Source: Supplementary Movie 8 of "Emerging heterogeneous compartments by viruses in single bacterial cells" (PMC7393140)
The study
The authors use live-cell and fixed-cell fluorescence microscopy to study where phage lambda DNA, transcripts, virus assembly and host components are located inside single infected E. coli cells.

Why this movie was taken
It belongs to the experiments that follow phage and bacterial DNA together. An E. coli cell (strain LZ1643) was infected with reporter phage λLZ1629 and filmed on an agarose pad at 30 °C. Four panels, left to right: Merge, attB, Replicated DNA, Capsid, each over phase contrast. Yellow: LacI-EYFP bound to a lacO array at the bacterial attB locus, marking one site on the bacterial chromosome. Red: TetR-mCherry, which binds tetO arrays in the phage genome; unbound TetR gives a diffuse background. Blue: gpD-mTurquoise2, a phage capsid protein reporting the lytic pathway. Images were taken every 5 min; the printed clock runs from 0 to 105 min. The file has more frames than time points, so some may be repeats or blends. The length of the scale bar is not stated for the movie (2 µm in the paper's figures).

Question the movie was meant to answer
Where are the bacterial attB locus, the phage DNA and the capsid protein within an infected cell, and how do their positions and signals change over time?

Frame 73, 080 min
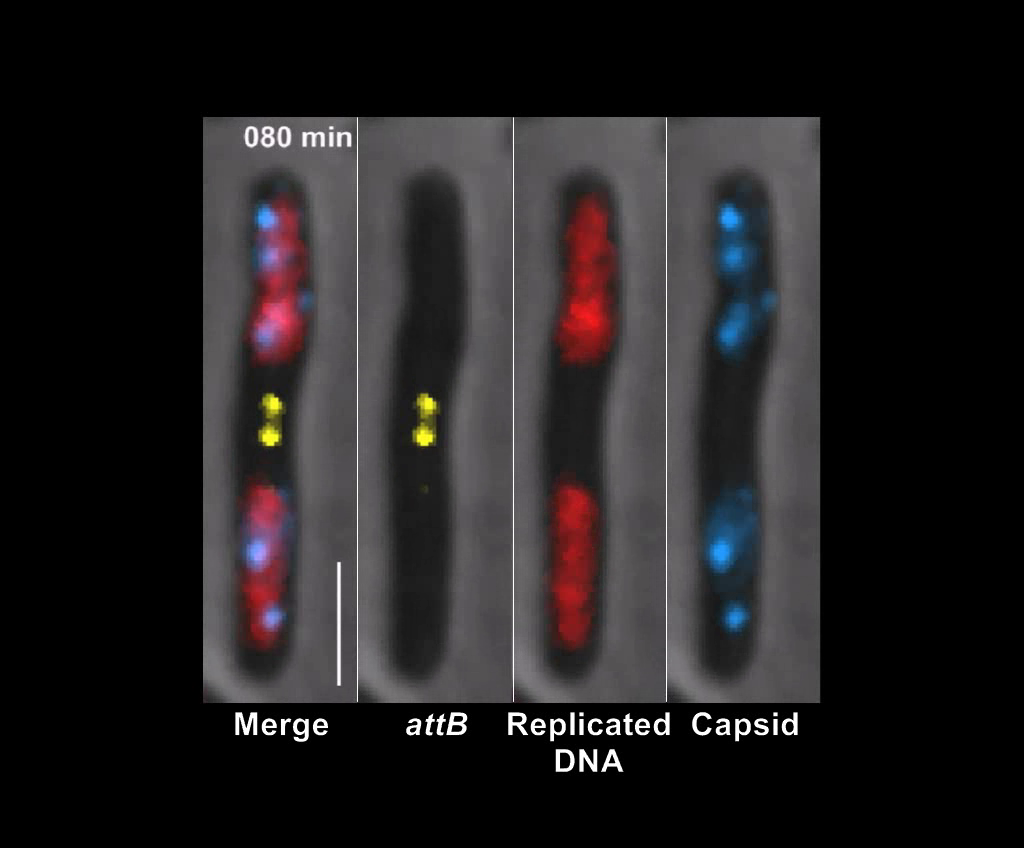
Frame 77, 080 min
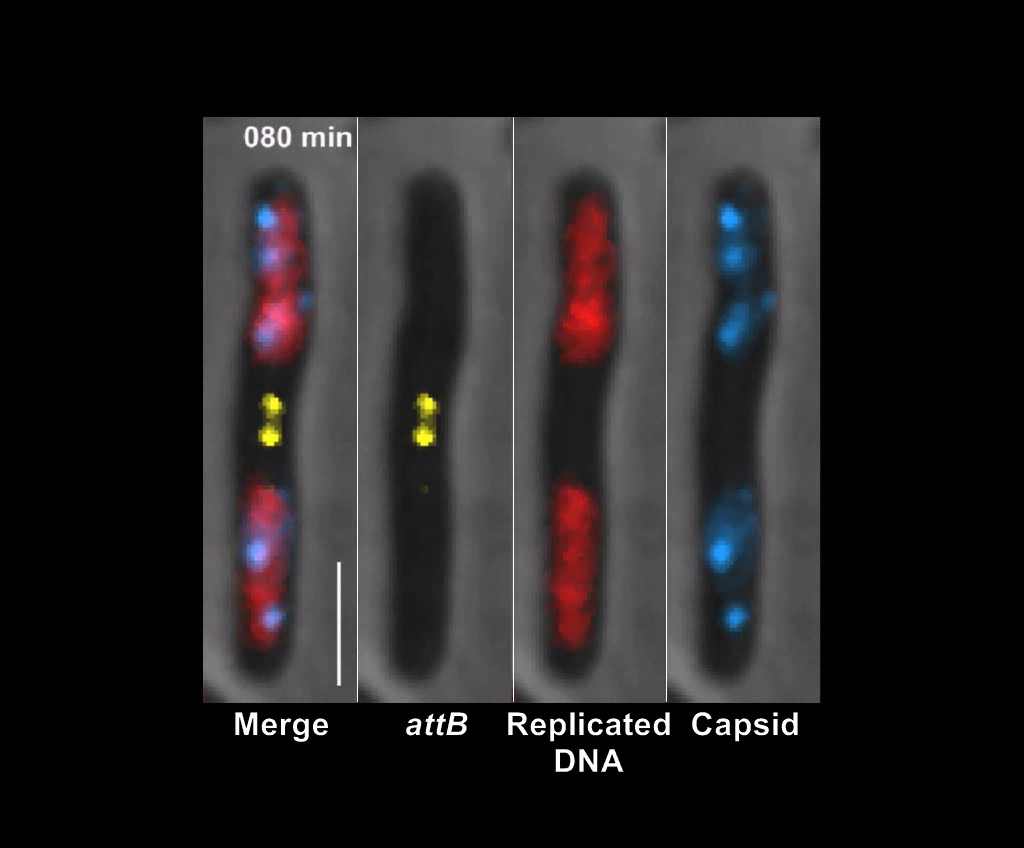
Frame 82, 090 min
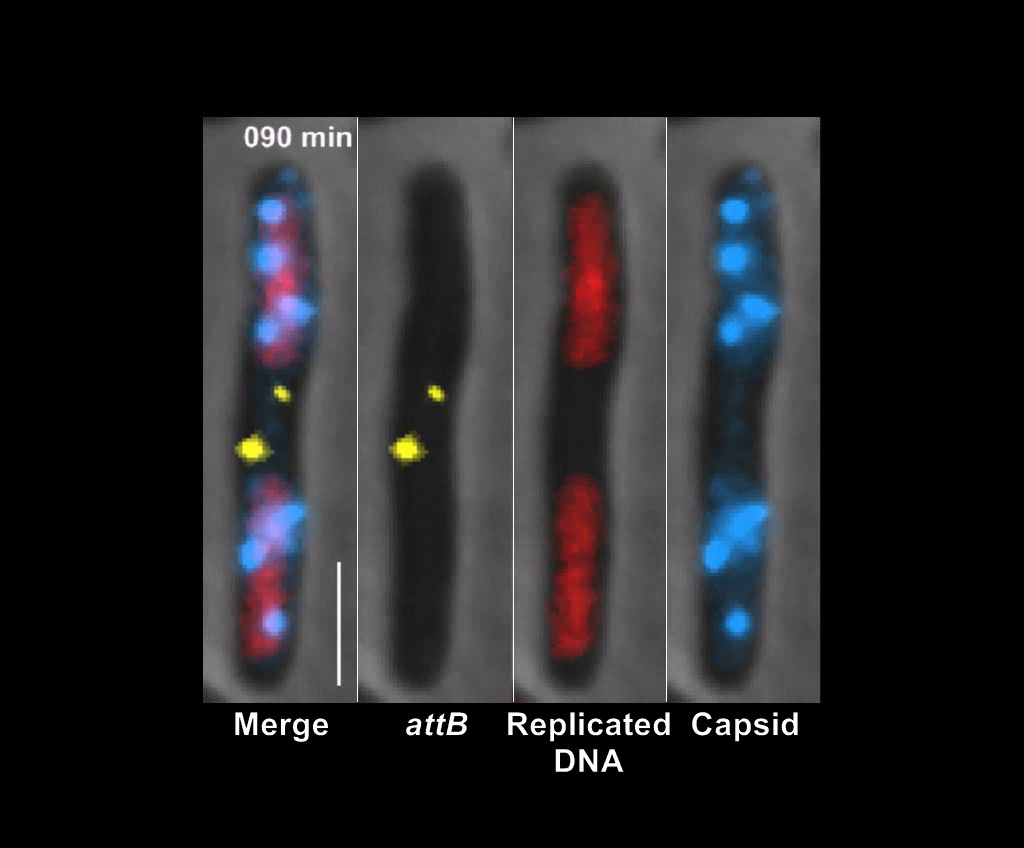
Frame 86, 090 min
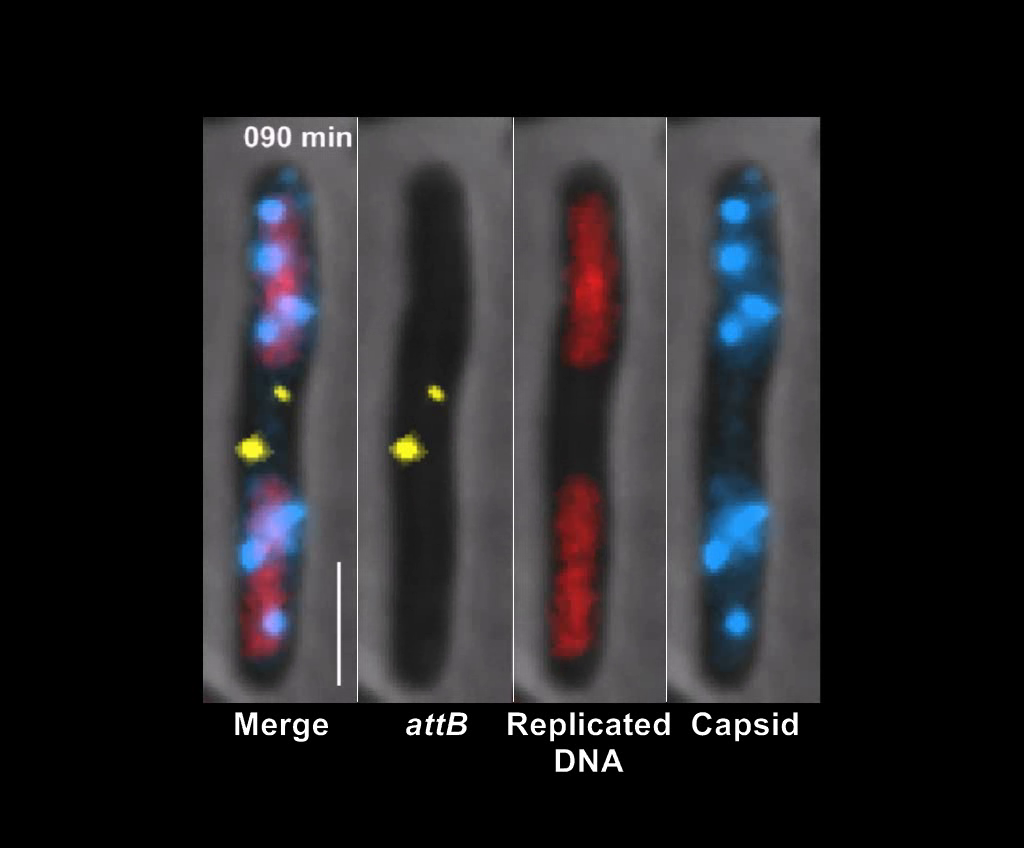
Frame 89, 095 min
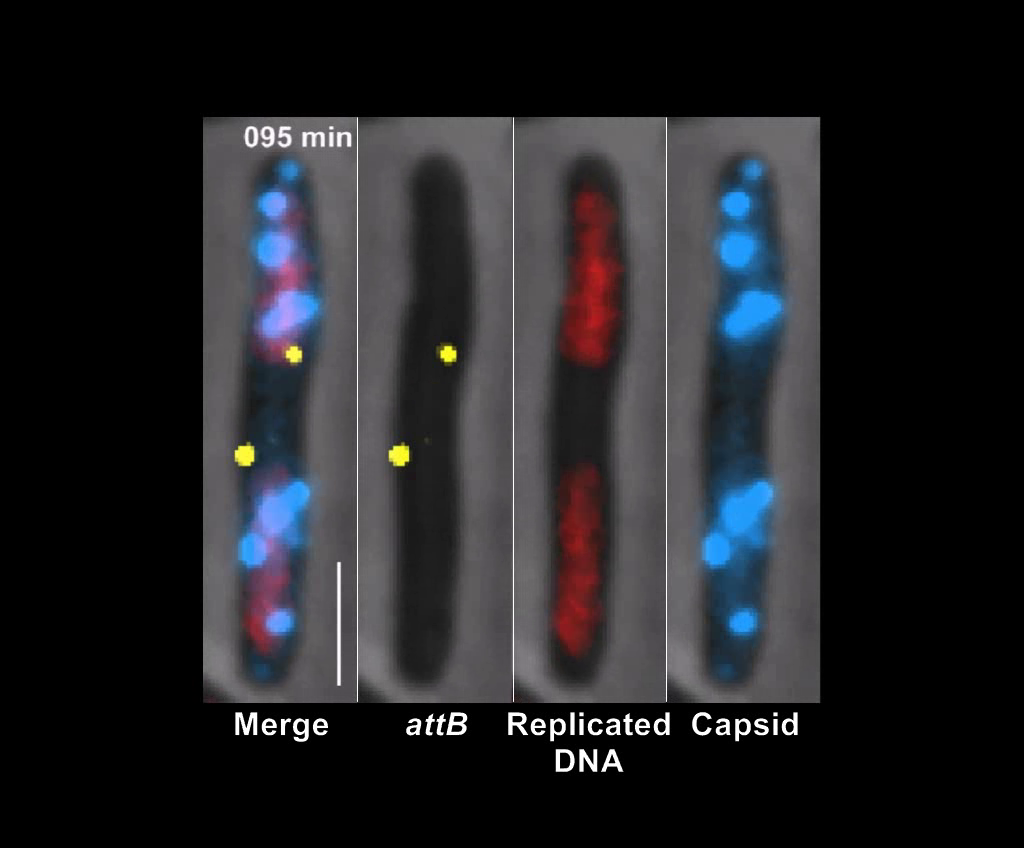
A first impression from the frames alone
The attB pair springs back to nearly its widest spacing in the last 15 min before lysis, as phage DNA signal fades and gpD accumulates. Seen: attB spacing is smallest at 80 min, widens a little at 85 min, more at 90 min, and by 95 min the straight-line distance is close to its 30 min maximum. The TetR clusters do not retreat. They dim over this period while gpD rises strongly. Inference: if unpackaged phage DNA had been compressing the host chromosome, packaging it into heads would lower the DNA volume outside and let the chromosome re-expand. Alternatives are membrane changes before lysis, host DNA breaking up or losing compaction, and chance motion. Recovery of a squeezed host chromosome through packaging is not something the background predicts, and it would give an optical readout of packaging progress.

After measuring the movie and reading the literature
Squeezed chromosome marks spring apart just before lysis
In one infected cell, two marked sites on the bacterial chromosome that had been drawing together moved apart again in the last 15 minutes before the cell burst. The region between the phage DNA masses did not clearly grow, and a second bursting cell did not do this, so release of the chromosome by phage packaging is not shown.

One squeeze-type cell was filmed, so everything here rests on 1 of 1, and the decisive tests (many squeeze cells aligned to lysis, a nucleoid label, packaging- and lysis-defective phage) could not be run.

In this cell two masses of replicating phage DNA grow inward from the poles, and the two attB loci of the host chromosome draw together between them. The first reader saw the pair separate again before lysis. That is real. Spacing falls from 1.79 um at 30 min to 0.53 um at 80 min, then rises to 0.63, 1.02 and 1.80 um at 85, 90 and 95 min; the cell has lysed at 100 min. The window has four independent images, and most of the recovery is one step, chiefly the upper locus reaching the edge of the upper phage mass. The loci also part sideways.

The proposed cause, packaging relieving pressure on the host chromosome, is not supported. The zone free of phage DNA should grow. It goes from 2.03 to 1.74 um, or 1.98 to 1.82 um with a fixed threshold; only the 50% threshold widens, by 0.13 um. Spacing also fell fastest from 65 to 80 min, while gpD rose about 44-fold. In the push movie, which also lyses by 100 min, gpD rises and TetR fades in the same way, but spacing ends lower, 1.46 to 1.11 um from 80 to 95 min. Against my reading, that cell did open by 0.27 um between 65 and 80 min, as gpD appeared. TetR fading does not report packaging by itself: the authors mention photobleaching, though the non-lytic control dims and later recovers.

The 0.78 um final displacement is the largest of 56 steps in three lytic cells, where others reach 0.53 um. In the non-lytic cell, sister loci move relative to each other by 0.69 and 0.96 um in 5 min. That cell is growing and segregating its chromosome, so it is an imperfect control, yet it shows that such jumps need no packaging.

I favour irregular locus motion or chance in one selected cell. Late loosening of the nucleoid is the main alternative; polysome loss expands nucleoids in uninfected cells, but nothing here measures it. Both causes are untested.

The source paper already plots the reopening at the end of the Fig. 3g kymograph, while Fig. 3f stops at 80 min; the passages I retrieved do not mention it. Supplementary Fig. 11d pools the last three time points of squeeze cells and reports a mid-cell bias. My searches found no report of packaging-driven recovery. What is left as new is a description of one cell.

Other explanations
1. Release of compression by packaging (first reader): about 7%. For: timing, TetR fading, gpD rise, the brief opening in Movie 6 at gpD onset. Against: host zone does not clearly grow; in this cell spacing fell 1.26 -> 0.53 um while gpD rose about 44-fold, 14 -> 610, from 65 to 80 min; Movie 6 ends with no reopening. Packaging itself was not measured.
2. Late nucleoid loosening from falling host transcription/polysomes, membrane changes or holin action: about 20%. For: polysome depletion expands nucleoids in uninfected cells (PMC12187137); loci end toward opposite walls. Against: no nucleoid, membrane or polysome marker; not seen in Movie 6 with similar lysis time. Untested.
3. Host DNA breaking, so loci drift independently: about 8%. For: uneven motion; the upper focus at 95 min overlaps the edge of the upper TetR cluster (red 65 of 150 at the focus), within about 0.13 um of its border. Against: foci stay compact. Untested.
4. Detection artefact (extra copies, display threshold, motion in depth) driving a meaningful part: about 10%. For: dim third spots at 80 and 95 min, variable focus brightness, 2-D views. Against: both main foci at 95 min are clear.
5. For the TetR fading only: bleaching or dilution. Movie 7 falls 1339 -> 1098 from 68 to 108 min. Non-lytic Movie 5 falls 1509 -> 1181 by 66 min, mostly within 11 min, then rises to 1589, so bleaching is possible but not proven.

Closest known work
Nearest: PMC7393140 (source, opened by passages and figures): the same trace is plotted in Fig. 3g. Left as new: only the description of the reopening, in one cell; its cause is untested.
PMC5300877 (Shao 2016, opened by passages): attB in lytic lambda cells moves toward the pole over time; positions in the last 15 min before lysis reported for lyso-lytic cells; no sister-attB spacing or recovery in the passages read.
PMC5303824 (Trinh 2017, opened by passages): gpD before lysis indicates burst size; nothing on attB in the passage returned.
PMC12187137 (opened by passages): nucleoid expands when polysomes are depleted; uninfected cells.
PMC6200837 (not opened, abstract): locus subdiffusion in externally compressed E. coli; not infection.
Searches for packaging or lysis relaxing the host nucleoid found no match.

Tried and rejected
Repeated or spliced frames: four real samples in the window, each distinct. Drift or swelling: spacing is relative, and cell width changes only 0.98 -> 1.00 um from 80 to 95 min. Widening host zone: three thresholds; two narrow, one widens by 0.13 um. Working check: the same methods find the earlier narrowing of the gap (3.1 to 1.9 um) and the spreading in Movie 7 (1.2 to 4.3 um), so no final reopening in Movie 6 is a usable null. Uniqueness of the jump: holds among lytic cells (largest of 56 steps), fails against Movie 5 (0.96 um, 1 of 11 steps).

